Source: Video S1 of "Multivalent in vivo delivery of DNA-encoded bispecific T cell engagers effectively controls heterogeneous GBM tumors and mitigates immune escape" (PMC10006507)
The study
The authors design a DNA-encoded bispecific T cell engager (EGFRvIII-DBTE), meant to bind the tumour antigen EGFRvIII and CD3 on T cells. They inject the plasmid into the muscle of NSG mice with electroporation and test the product in culture and in mouse models of glioblastoma.

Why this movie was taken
It is part of the T cell activation tests. U87vIII cells (human U87-MG glioblastoma cells made to express EGFRvIII with a GFP reporter) were plated, then primary human T cells and day-14 mouse serum were added. Left: serum from a mouse given pVAX1, the empty vector. Right: serum from a mouse given EGFRvIII-DBTE. Green is GFP (U87vIII cells), red is a fluorescent CD69 antibody (T cell activation marker), blue is a caspase-3 dye (apoptosis pathway); these are overlaid on bright field. T cells carry no label of their own. The clock shows hours after adding T cells and serum, from 02 to 47. No scale bar; frame interval not stated.

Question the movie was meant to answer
How do the tumour cells and T cells behave over time with each serum, and where and when do the CD69 and caspase-3 signals appear, if at all?

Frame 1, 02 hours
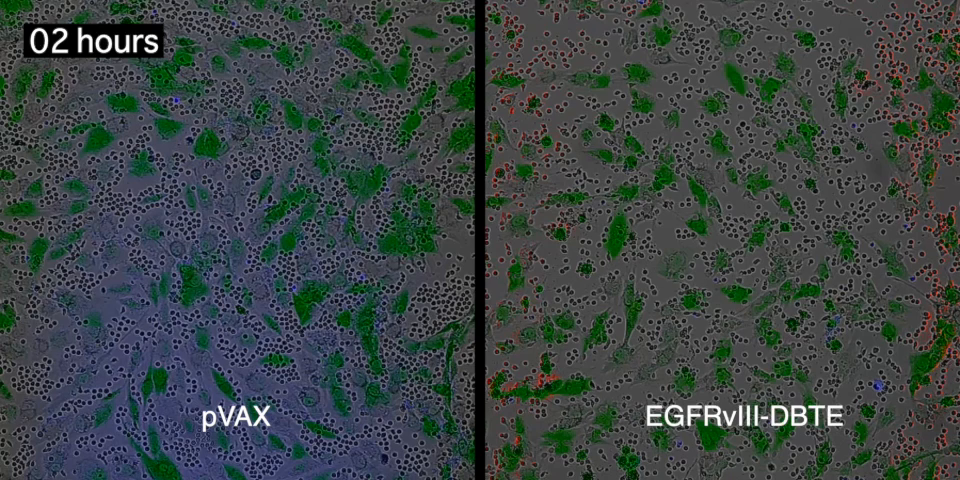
Two human cell types share each dish: adherent U87vIII glioblastoma cells carrying EGFRvIII and GFP, and unlabelled primary T cells, visible by bright field as small round cells. Few T cells carry receptors that recognise a given tumour. A bispecific engager bypasses that limit by tying CD3 to EGFRvIII, so contact with a tumour cell can trigger T cell signalling whatever the receptor's specificity. In other T cell work, CD69 reaches the surface within hours of triggering, and delivered perforin and granzymes then activate caspase-3 in the target. The movie tests whether serum from DBTE-injected mice contains enough working engager to start this sequence, with pVAX1 serum as the control.

At 2 hours the tumour cells in both dishes are largely attached and spread, with GFP retained in their cytoplasm. With pVAX1 serum, T cells lie mostly as separate round cells in the gaps, as expected at rest. With DBTE serum, many already crowd onto tumour cells, giving them a knobbly outline, probably early engager-bridged contacts. CD69 signal rims cells mainly at that field's margins, so uneven background may contribute and activation remains uncertain. Caspase-3 signal is limited to scattered spots; the diffuse haze in the pVAX1 dish also covers cell-free areas, so it is background, not apoptosis.

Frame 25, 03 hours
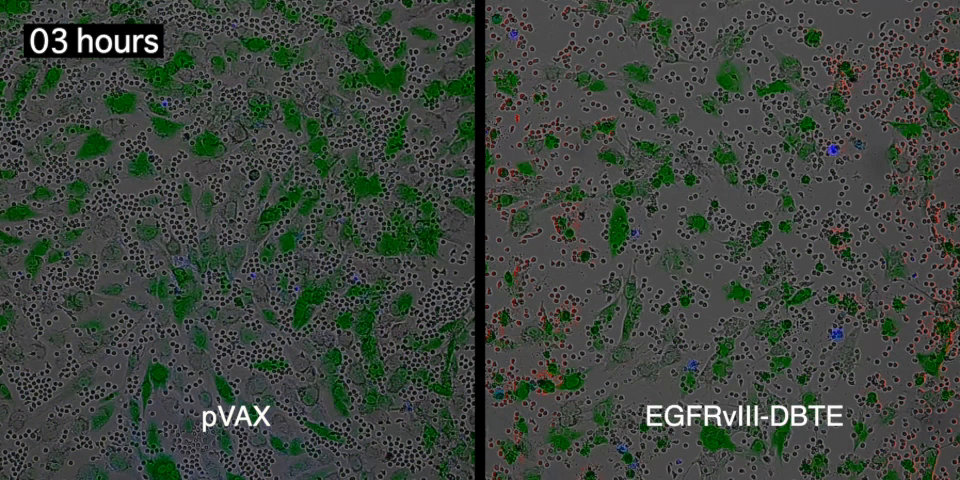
With DBTE serum, the sequence seems to be moving from contact toward killing. T cells gather into tighter clumps on the U87vIII cells, and more of these tumour cells have pulled in their edges to become compact and knobbly; GFP-positive area is already about a fifth lower than at 2 hours. Several bright caspase-3 spots have appeared among the clumped cells, where there were only a few faint ones an hour earlier. In other T cell work, granzymes can activate caspases in a target within an hour or so of contact, so early engager-driven killing is plausible. At this resolution, though, some of the dying cells could be T cells.

CD69 signal now also rims a few T cell clusters away from the field's margins. T cells touching GFP-positive cells are not rimmed more often than those farther off (about 8% against 18%), however, so background is still a fair explanation and activation remains provisional.

With pVAX1 serum, tumour cells stay spread and T cells stay mostly separate, with only a few small caspase-3 specks. The diffuse haze has largely faded without cell loss but persists faintly, including over cell-free ground, supporting its reading as background.

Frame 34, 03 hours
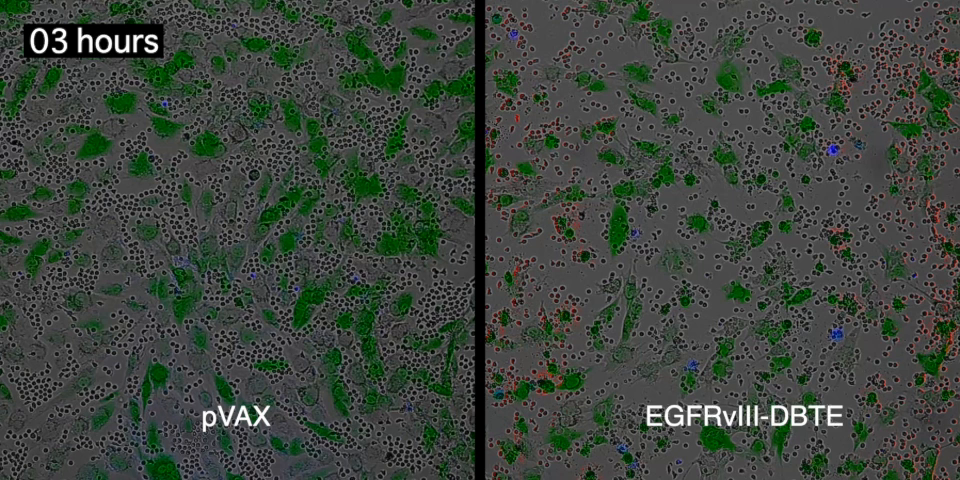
Neither dish visibly changes: the clock stays at 03 hours and every T cell and tumour cell keeps its position and outline. Because T cells normally crawl and jostle within minutes, this is almost certainly the same time point held on screen, so it says nothing about whether T cell contacts are stable or killing has paused.

The held view does sharpen the control. With pVAX1 serum, T cells pack densely between and against U87vIII cells, yet show no clear CD69 rims, so closeness to the tumour is not enough to give that signal. Some large, spread cells in this dish have little or no GFP, probably tumour cells with low reporter expression, so dim GFP alone should not be read as death.

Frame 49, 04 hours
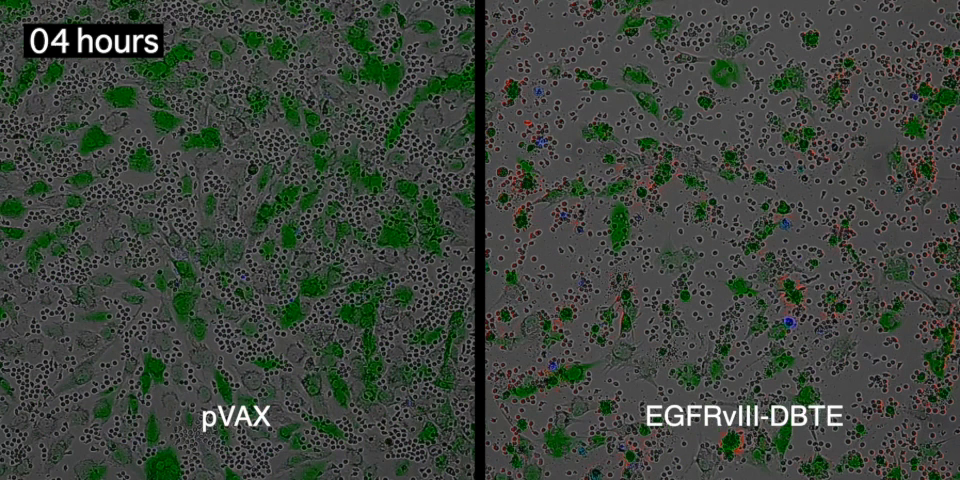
With DBTE serum, T cell activation now follows tumour contact. CD69 signal rings several T cell clusters on U87vIII cells well inside the field, and some cells that were spread an hour ago are now compact, knobbly and encircled by CD69-positive T cells. Away from the margins, about 28% of T cells touching GFP-positive cells carry CD69 rims, against about 10% of those farther off, a contact advantage that was absent at 3 hours. The margins still hold the densest signal, so background persists there, but the interior pattern suggests the engager is triggering CD3 where it bridges the two cell types. Many T cells nearby remain single with little CD69, and some are elongated, as crawling T cells are. The compact tumour shape may reflect T cells pulling on and covering the cell, or early injury; retained GFP argues against wholesale membrane rupture.

Caspase-3 signal has shifted rather than clearly built up: bright bodies seen at 3 hours are gone from their places and others light up elsewhere. Dying cells may be detaching or being moved, and their identity remains uncertain.

With pVAX1 serum, tumour cells stay spread among T cells without clear CD69 rims, and caspase-3 specks remain rare.

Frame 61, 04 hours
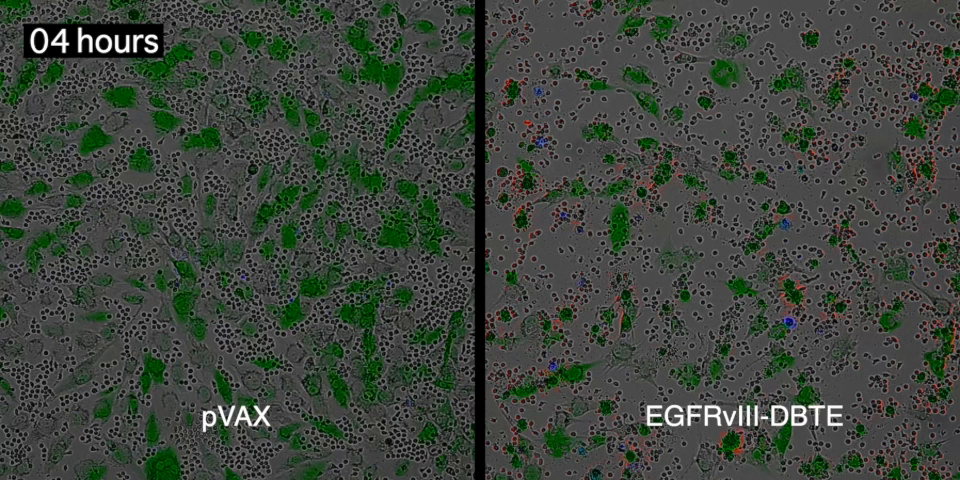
Neither cell population visibly moves or changes: every T cell, tumour cell and caspase-3 body stays in place, so this is probably the 4-hour time point still held on screen, and it says nothing about contact stability or killing rate.

The held view shows how uneven the DBTE response is. One compact U87vIII cluster is ringed by strong CD69 signal, while a large elongated tumour cell nearby carries several round cells, probably T cells, with little CD69. Engagement may be at different stages from cell to cell, or EGFRvIII levels may differ. One caspase-3-positive body seems to overlap GFP, hinting at a dying tumour cell, but a brighter one beside the CD69-ringed cluster has no clear GFP and could be either cell type. Small granules around some GFP-poor cells may be fragments of dying cells, though without caspase-3 signal there that remains a guess.

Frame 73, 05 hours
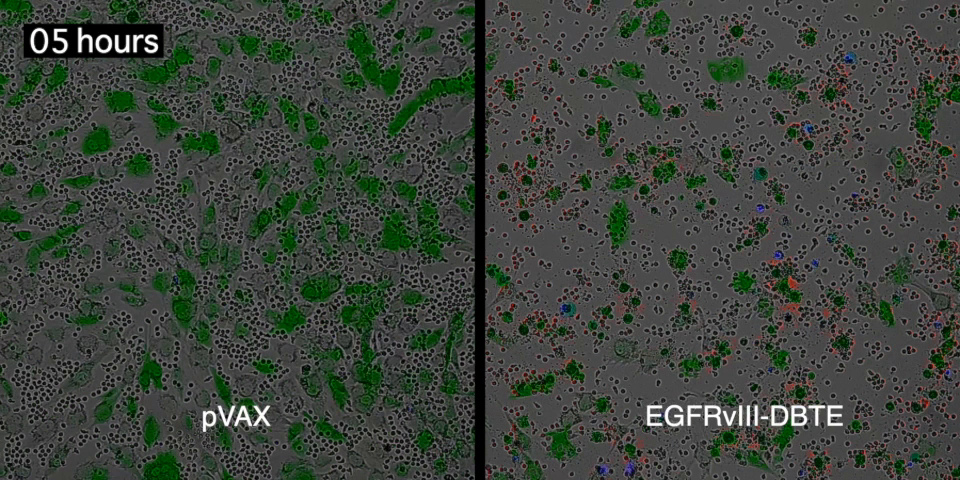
With DBTE serum, T cells are converting more spread U87vIII cells into compact targets. In mid-field, a smooth, angular tumour cell has rounded and gained a scalloped rim of attached T cells. A flat, dim neighbour has contracted into a knobbly, T cell-covered body with brighter GFP, most likely because the same reporter now fills a thicker cell. The cluster ringed earlier keeps its T cells and has stronger CD69 patches, consistent with sustained CD3 triggering.

Tumour cell death is now better supported: where a compact GFP-positive cell sat under T cells, a smooth, round cell carries both GFP and caspase-3 signal. Other caspase-3 bodies lack GFP and could be either type. Where two bright bodies shone at 4 hours, grainy remnants with little or no signal seem to remain, so fading after membrane failure may explain the turnover better than the earlier idea of detachment.

With pVAX1 serum, tumour cells stay spread and T cells show no clear CD69 rims.

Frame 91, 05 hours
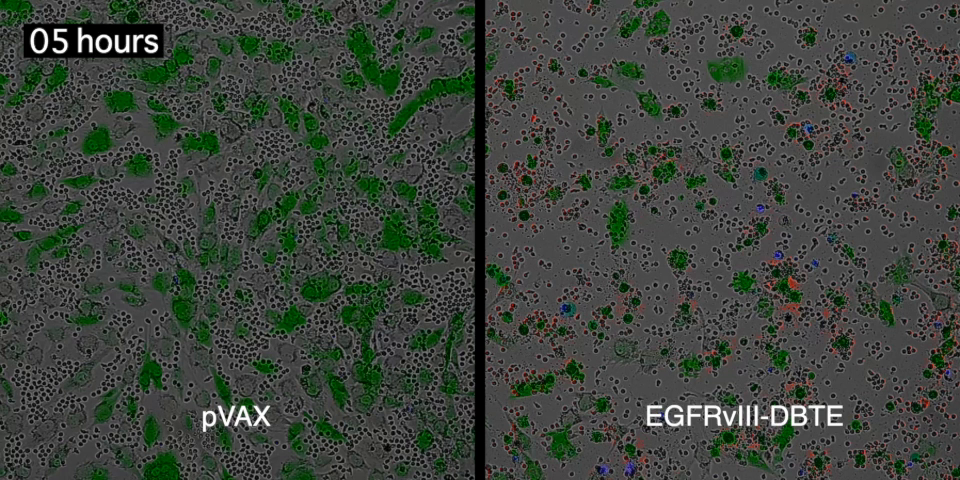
Neither population visibly changes: T cells, tumour cells and caspase-3 bodies all keep their places, so this is almost certainly the 5-hour time point still on screen, and it cannot show whether contacts or killing continue.

The held view does suggest how contact relates to death in the DBTE dish. The smooth cell carrying both GFP and caspase-3 signal has few T cells against it, whereas knobbly, T cell-covered U87vIII cells nearby keep GFP without obvious caspase-3 signal. T cells may leave a target around the time it commits to apoptosis, freeing them to attack again. No T cell is seen leaving, however, and caspase activity may not be the release signal: in one keratinocyte assay, a caspase inhibitor blocked death without changing how long T cells stayed arrested (PMC4011687).

CD69 also varies among contacts: the scalloped mid-field target has little around it, while the nearby cluster has a bright, solid patch. That patch may include antibody stuck to debris or dead cells, so its brightness is not a simple measure of activation.

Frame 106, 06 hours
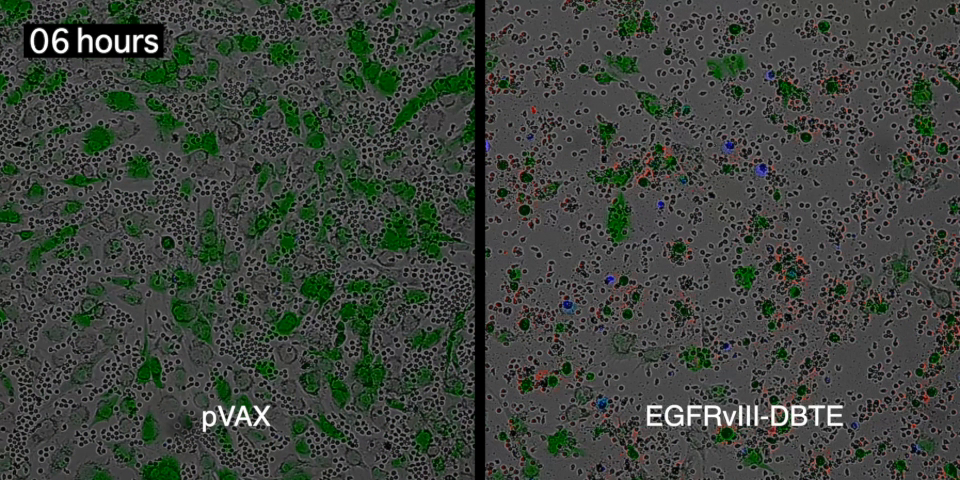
With DBTE serum, T cells are now removing U87vIII cells at close to their fastest rate: GFP-positive area falls by about a third within this hour. At least one cell appears to pass from apoptosis to membrane failure. The smooth cell carrying GFP and caspase-3 signal at 5 hours has probably become the pale, swollen body now in its place, which keeps caspase-3 signal but has lost GFP. Soluble GFP leaking through a ruptured membrane would explain this, so a caspase-3 body without GFP may still be a former tumour cell. A second such body lies where a compact GFP-positive cell sat, though its identity is less certain.

T cell activation seems to follow contact: the formerly flat mid-field cell that contracted at 5 hours now has CD69-positive T cells around it and a smaller GFP-filled core, while its scalloped neighbour still has little CD69. The nearby cluster now contains a GFP and caspase-3 double-positive spot, while its solid CD69 patch has given way to cell rims, supporting caution about that patch.

With pVAX1 serum, the tumour layer persists without clear CD69 or caspase-3 signal; one cell has rounded up, perhaps to divide.

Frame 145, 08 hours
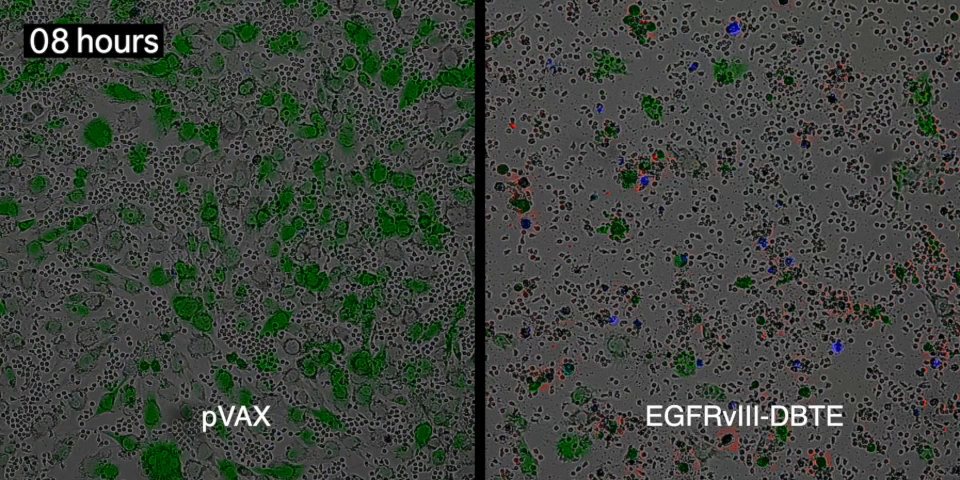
With DBTE serum, T cells have by now removed most of the tumour layer: GFP-positive area is about a fifth of its 2-hour value, and caspase-3 bodies are at their most numerous so far, about two dozen at 7 and 8 hours. The T cells themselves look activated, with larger outlines and about a third of them elongated, as crawling cells are, against less than a fifth at 2 hours.

One death can be followed from attack to apoptosis. The contracted mid-field cell, ringed by CD69-positive T cells at 6 hours, has fewer close contacts at 7 hours, then at 8 hours is a larger, smooth body carrying both GFP and caspase-3 signal. The same order fits the idea that T cells leave around the time of commitment to death. Its scalloped neighbour, engaged at about the same time, still holds GFP. The large elongated cell stays spread until 7 hours, then contracts quickly into a T cell-covered clump. The nearby CD69-ringed cluster has lost most of its GFP-filled cells, leaving caspase-3 bodies and thinner CD69 rims. Caspase-3 bodies seen at 6 hours are mostly gone by 7 and others replace them, so any single count underestimates cumulative death.

With pVAX1 serum, tumour cells reshape or retract individually, but the GFP-positive layer persists among T cells without clear CD69 rims.

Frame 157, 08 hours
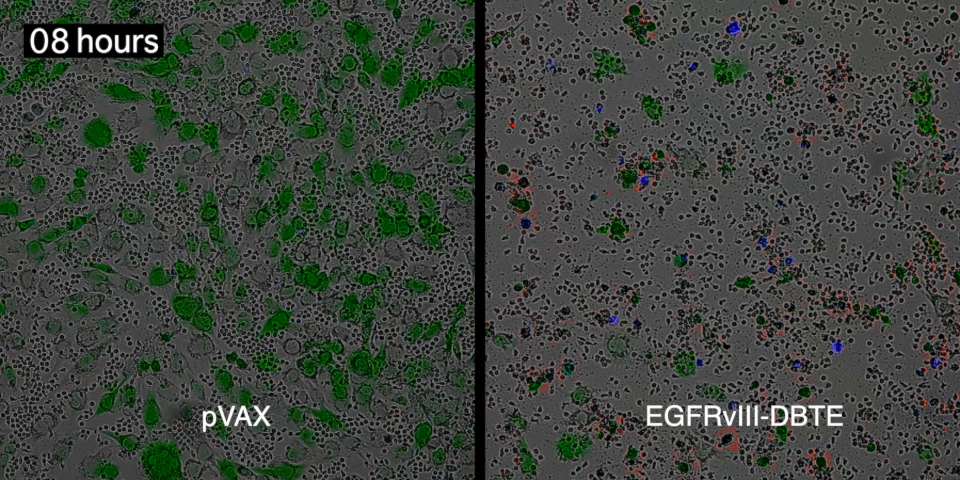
Neither population visibly changes: T cells, tumour cells and caspase-3 bodies all keep their places, so this is almost certainly the 8-hour time point still on screen, and it says nothing about whether killing continues or has paused.

The held view does show that CD69 and caspase-3 mark different phases of the attack. In the DBTE dish, CD69 rims are strongest where T cells pack around U87vIII cells that still hold GFP, including a chain of T cells ending on a small GFP-filled remnant. The brightest caspase-3 body nearby stands nearly alone, without clear GFP or a CD69-positive ring; it could be a late-stage tumour cell or a dying T cell. Part of the chain has CD69 rims but little GFP beneath. In other T cell work, CD69 persists for hours after triggering, so those cells may have outlasted their target, though a GFP-poor tumour cell underneath is also possible.

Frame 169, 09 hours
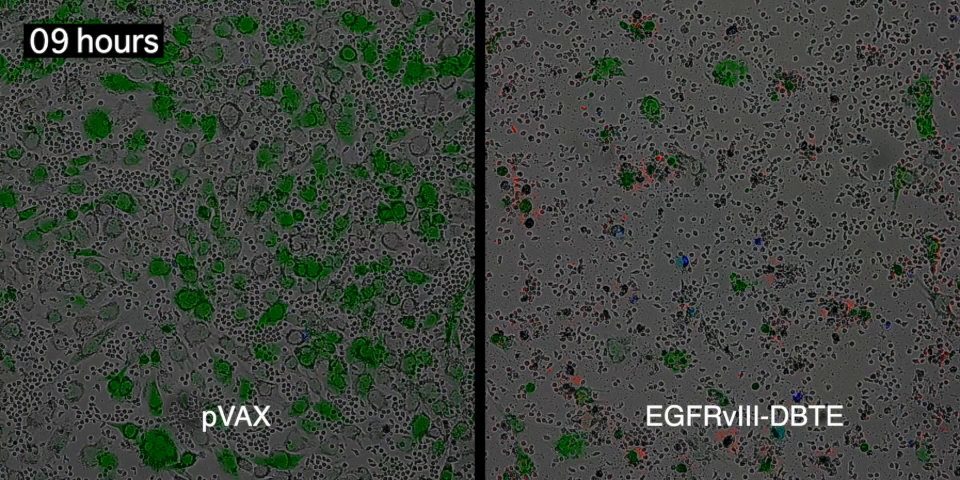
With DBTE serum, several U87vIII cells cross into apoptosis within this hour, although the main wave of killing is now subsiding. One knobbly, GFP-rich target under T cells at 8 hours is replaced by a smooth body with caspase-3 signal and little GFP, so apoptosis and probable membrane leakage can fit within about an hour. At least two other compact GFP-positive cells give way to bodies carrying both signals. The mid-field target followed from 6 hours has moved on: its GFP has faded while caspase-3 signal fills one side, and it stands almost free of T cells, again fitting release around the lethal hit. Another target, however, has lost its GFP and left a grainy clump still packed with T cells, so release is not universal.

The brightest caspase-3 body has vanished, so both dyes continue to miss completed deaths. A large T cell-covered cell nearby keeps its GFP, showing that killing is not synchronised. Caspase-3 bodies are about half as many as at 8 hours and CD69 signal has dropped by more than a third, as expected when few targets remain to trigger CD3. CD69 persists in clusters, partly as patches that may include debris.

With pVAX1 serum, the tumour layer persists without clear CD69 rims and with only a rare caspase-3 speck.

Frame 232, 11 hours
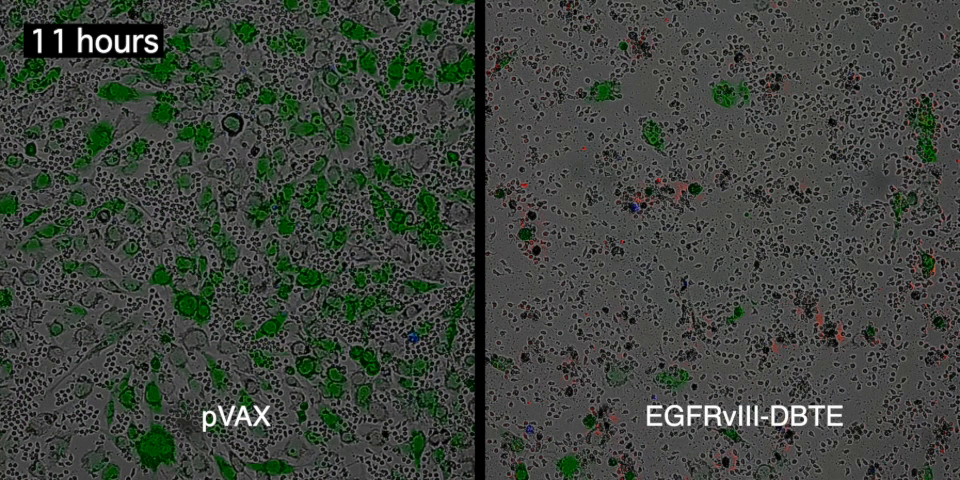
With DBTE serum, T cells keep removing U87vIII cells one by one. In the CD69-positive chain, a compact GFP-rich target survives to 10 hours, then by 11 hours has given way to a caspase-3 spot with little GFP. At the chain's other end, a flat, dim tumour cell has probably contracted into the round GFP-filled body that now sits beside a CD69 patch. The mid-field target followed earlier shrinks by 10 hours and leaves a dark remnant with faint caspase-3 signal at 11 hours, an apparently complete course from attack to collapse over about six hours.

Several large T cell-covered targets still keep GFP, so sensitivity or time of engagement varies. Few caspase-3 bodies remain at 11 hours, perhaps because fewer targets are entering apoptosis. The whole dish image shifts at 11 hours, so shared displacement is not migration.

With pVAX1 serum, the tumour layer persists; one GFP-poor cell rounds up, perhaps to divide, and isolated caspase-3 spots suggest low background death.

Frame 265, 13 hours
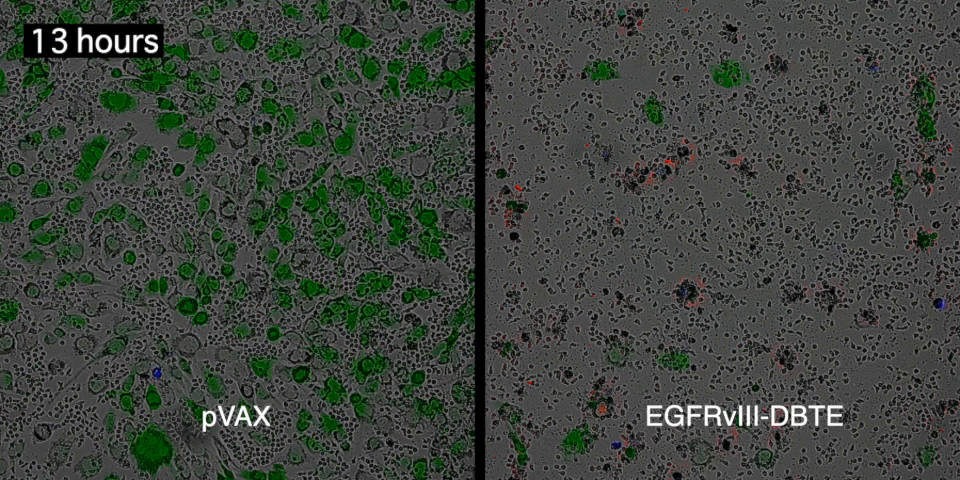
With DBTE serum, T cells now kill only an occasional U87vIII cell, and total GFP-positive area barely changes from 11 to 13 hours, at about an eighth of its starting value. The scalloped mid-field target, engaged since 5 hours with little CD69 around it, dims to a faint spot by 12 hours and leaves only loose T cells by 13; its neighbour, engaged at about the same time, was already a remnant at 11, so attacks of different strength seem to run at different speeds. The round GFP-filled target in the CD69-positive chain holds until 12 hours, then gives way to a dark clump with caspase-3 specks. Near the old mid-field remnant, a spindly, GFP-poor cell, probably a tumour cell, has apparently contracted into a CD69-ringed clump, with caspase-3 signal inside it at 13 hours. Caspase-3 bodies stay few throughout, so killing has slowed without stopping.

CD69 signal thins around clumps without visible GFP, perhaps because T cells disperse once their target is gone. Several large T cell-covered targets keep their GFP, so they resist or die more slowly.

With pVAX1 serum, the tumour layer persists without clear CD69 rims. The rounded GFP-poor cell looks paired at 12 hours and flattened by 13 as two cells, supporting division.

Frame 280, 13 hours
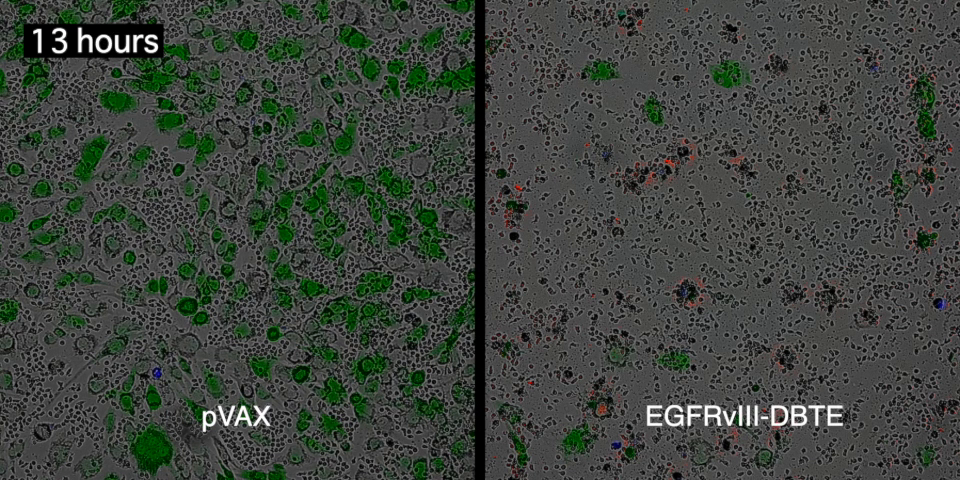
Neither population visibly changes: T cells, tumour cells and caspase-3 bodies keep their places, so this is almost certainly the 13-hour time point still on screen. It cannot show whether the remaining targets are resisting or are about to die.

The held view does suggest why some U87vIII cells outlast others in the DBTE dish. Several large GFP-rich survivors have a knobbly cover of T cells but little CD69 around them, whereas the strongest CD69 signal lies on clumps with little or no GFP. These survivors may carry less EGFRvIII, so bridged T cells are triggered weakly, or they may have been engaged more recently. Contact alone is therefore a poor guide to activation. The match is imperfect, since some GFP-positive cells near the dish image's margins do have CD69 rims. Many unattached T cells look elongated and CD69-poor, consistent with crawling, while those with pVAX1 serum remain mostly round among GFP-positive tumour cells.

